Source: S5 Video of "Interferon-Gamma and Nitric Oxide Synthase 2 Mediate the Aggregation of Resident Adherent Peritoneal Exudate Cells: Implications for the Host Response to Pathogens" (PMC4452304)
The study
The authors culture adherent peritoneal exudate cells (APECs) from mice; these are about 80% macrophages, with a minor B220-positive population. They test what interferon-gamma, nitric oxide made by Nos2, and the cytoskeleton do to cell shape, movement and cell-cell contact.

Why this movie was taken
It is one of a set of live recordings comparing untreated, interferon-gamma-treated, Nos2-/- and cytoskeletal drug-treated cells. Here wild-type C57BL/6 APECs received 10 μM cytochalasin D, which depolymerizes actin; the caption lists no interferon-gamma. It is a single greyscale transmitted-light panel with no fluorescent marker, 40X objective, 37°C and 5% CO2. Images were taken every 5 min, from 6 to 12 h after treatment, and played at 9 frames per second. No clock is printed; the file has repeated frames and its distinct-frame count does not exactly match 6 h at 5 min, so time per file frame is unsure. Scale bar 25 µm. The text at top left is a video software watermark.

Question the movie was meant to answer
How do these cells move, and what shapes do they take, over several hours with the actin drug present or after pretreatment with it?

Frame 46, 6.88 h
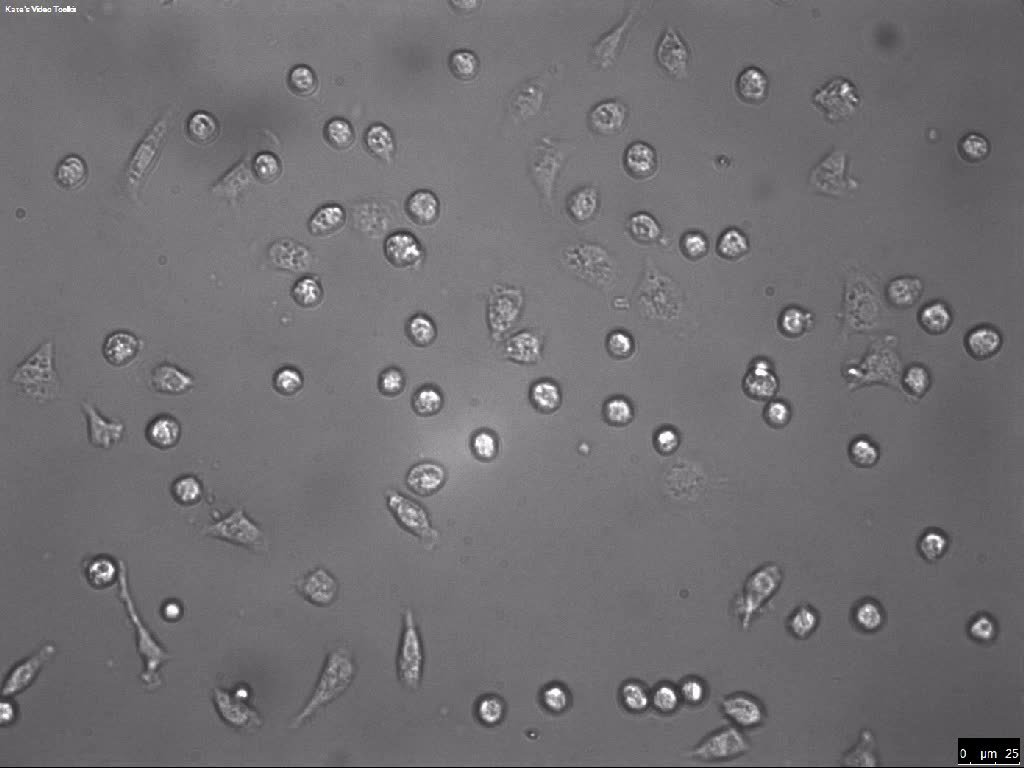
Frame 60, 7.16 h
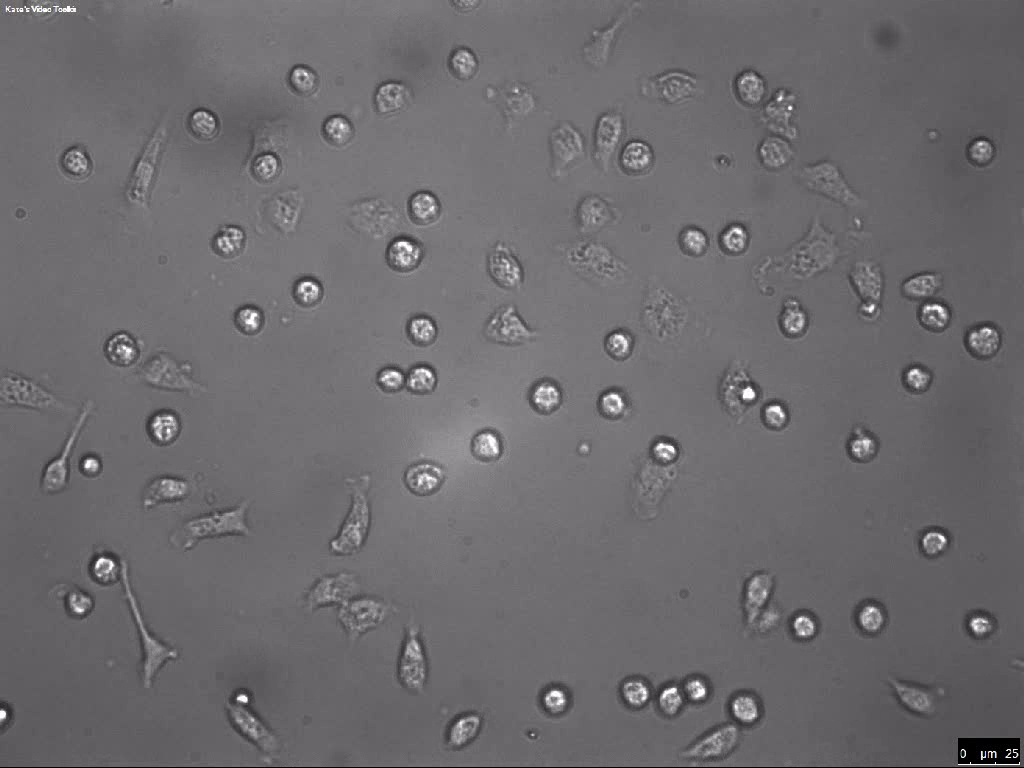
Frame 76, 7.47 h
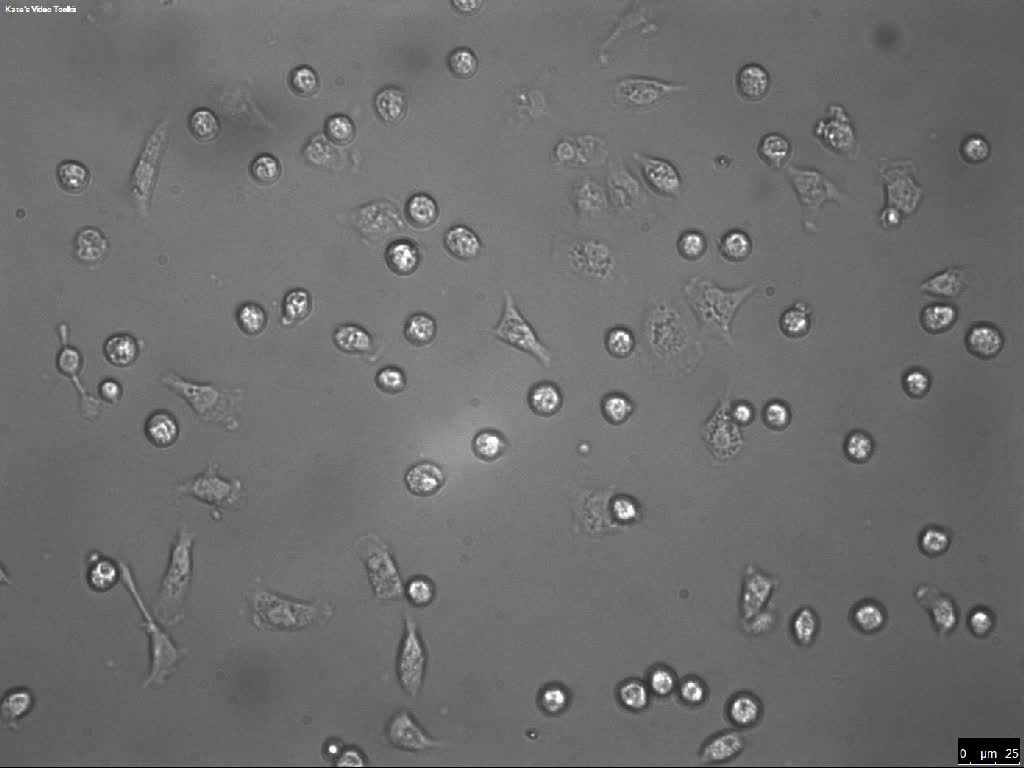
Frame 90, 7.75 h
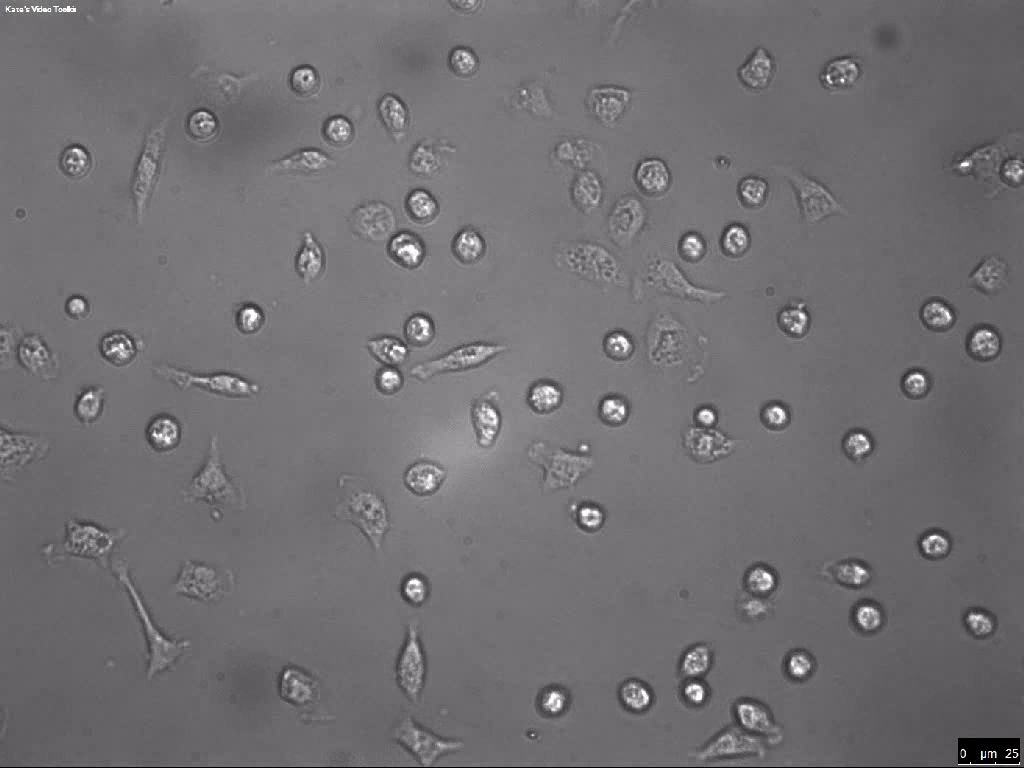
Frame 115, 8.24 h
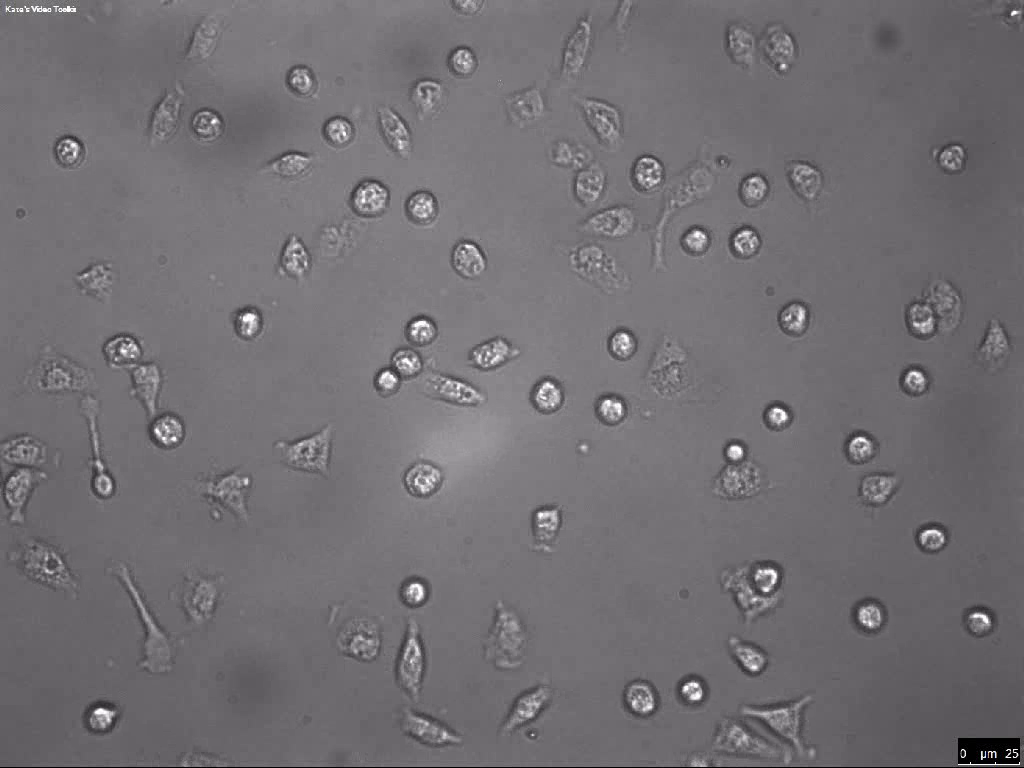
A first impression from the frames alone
A small sphere stays attached to one host for about five hours, then turns pale with a bright grain and is still not engulfed. Seen: most contacts here are brief, but this small bright sphere stays with one host through crawling, polarizing and repeated rounding. Around 11.1 h it changes from a refractile body to a pale disc with one bright grain. It then shifts around the rounded host, is lost from view at 11.45 h, reappears at 11.57 h and ends beside the host on a narrow neck. Known: macrophages normally engulf dying cells with actin-driven cups, and cytochalasin blocks phagocytic cup closure. Inference: the binding step may be intact while internalization stalls, so the prey dies or swells on the surface. A live lymphocyte bound to a macrophage that later died is an alternative.

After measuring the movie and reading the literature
Small cell rides a macrophage, then seems to die
In one culture given an actin-blocking drug, one small round cell stuck to one large crawling cell for hours, then seemed to break up and swell without visibly being swallowed; two small bodies in a culture without that drug also rode their hosts for hours, so the drug cannot be named as the cause.

First, what could not be tested: no matched vehicle movie at 6-12 h exists, no label marks cell type or death, and the supplementary bead-uptake plot could not be seen. Cause and mechanism are therefore open.

The event itself is real, in one pair. A small bright sphere starts free among rounded cells. At about frame 37 it touches a larger granular cell, which then flattens and crawls with the sphere on its edge. The pair can be followed, with sparser sampling between frames 109 and 236, to the last frame. The free start rules out a lobe of the host. Fitted diameter is 7.3-7.7 um in 8 of 8 frames up to 250. Within about five distinct images the outline becomes uneven, a small blob appears, two bright grains show, and a paler, apparently larger disc with a grain remains. The circle fit failed on that disc, so swelling is judged by eye. The disc is hidden for one distinct image and is otherwise at the host's side to the end. The field does not drift. The 111 distinct images put the contact at about 5.3 h if they span 6 h, or about 8 h at 5 min each.

The change looks like the death of a small cell with condensed fragments, which is inference. The size would suit a lymphocyte, and the cultures contain a minor B220-positive population.

That cytochalasin stalled engulfment is plausible, since the paper reports lower bead uptake and Fig 8A shows disrupted actin. The comparison available does not support it as the specific cause. In the colcemid movie, 2 of 2 hand-picked small bodies stay with their hosts for long periods, one for about 43 distinct images. Colcemid is not a vehicle control, and one body overlies its host at the end, so this weakens the drug reading without refuting it. In the cytochalasin movie, 0 of 3 small bodies looked at were clearly ingested, but one of these was debris of unresolved fate. Cells here also crawl and spread, and the text read does not say whether drug remained. A sphere unchanged for hours may have been alive, giving only about 20 images in which clearance of a dead partner could be judged.

The nearest opened paper separates tethering from engulfment, but found cytochalasin D blocked both in its cells. What is left as new is one unlabelled pair followed from contact to apparent death.

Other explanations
1. Live lymphocyte held by ordinary adhesion that died late by chance (about 0.45; overlaps with the best explanation): for, unchanged for about 77 images before the change, and 2 of 2 S6 bodies also persist; against, nothing decisive. 2. Already-apoptotic prey tethered and not engulfed because actin is blocked (about 0.2): for, late fragmentation and known pharmacology; against, S6 persistence, hours of stable outline, and a published system where cytochalasin D abolished tethering too. 3. Bleb or lobe of the host (under 0.03): refuted by frames 21-34 with the sphere free. 4. Different partner after 10.9 h (under 0.05): the change is seen in consecutive distinct images. 5. Focus or encoding artefact (under 0.03): neighbours keep their look through 245-308. 6. Uptake with re-emergence at 279-282 (about 0.05): overlap with the rounded host is enough.

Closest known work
Nearest opened: PMC4669813 (passages), Dransfield et al. 2015. Same: tethering and engulfment of apoptotic cells are separable, and it cites TIM4 as the tether on peritoneal macrophages. Differs: in its glucocorticoid-treated macrophages cytochalasin D blocked tethering as well as uptake. PMC4669715 (passages): two-step engulfment with Tim-4 as tether; cytochalasin D abolishes Anxa5-GPI-driven efferocytosis in LR73 cells by flow assay. PMC4452304 (source, passages opened): CytD lowers bead uptake. Search hits only, not opened: PMC6396166 (apoptotic and necrotic thymocytes engulfed alike), PMC1716176 (uncleared neutrophils go to secondary necrosis). Left as new: only one unlabelled pair followed from first contact to the apparent death of the partner.

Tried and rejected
Automatic small-sphere counts gave no output, so no population count is claimed. The circle fit of the pale disc failed, so swelling is by eye. Bright debris near the pair: picked up at a cell's edge at about frames 25-42, still at a moving host's edge near frame 64, fate unresolved, so it neither shows nor excludes ingestion. Lower-left small body: rides a moving host from frame 3 to 64, probably to 81 at the image edge, not seen to enter. S6 sphere at frames 75-83 moves on and is not a persistent pair, so not every contact lasts. S1 crops too crowded. Search for stable B cell-macrophage pairs found nothing close.

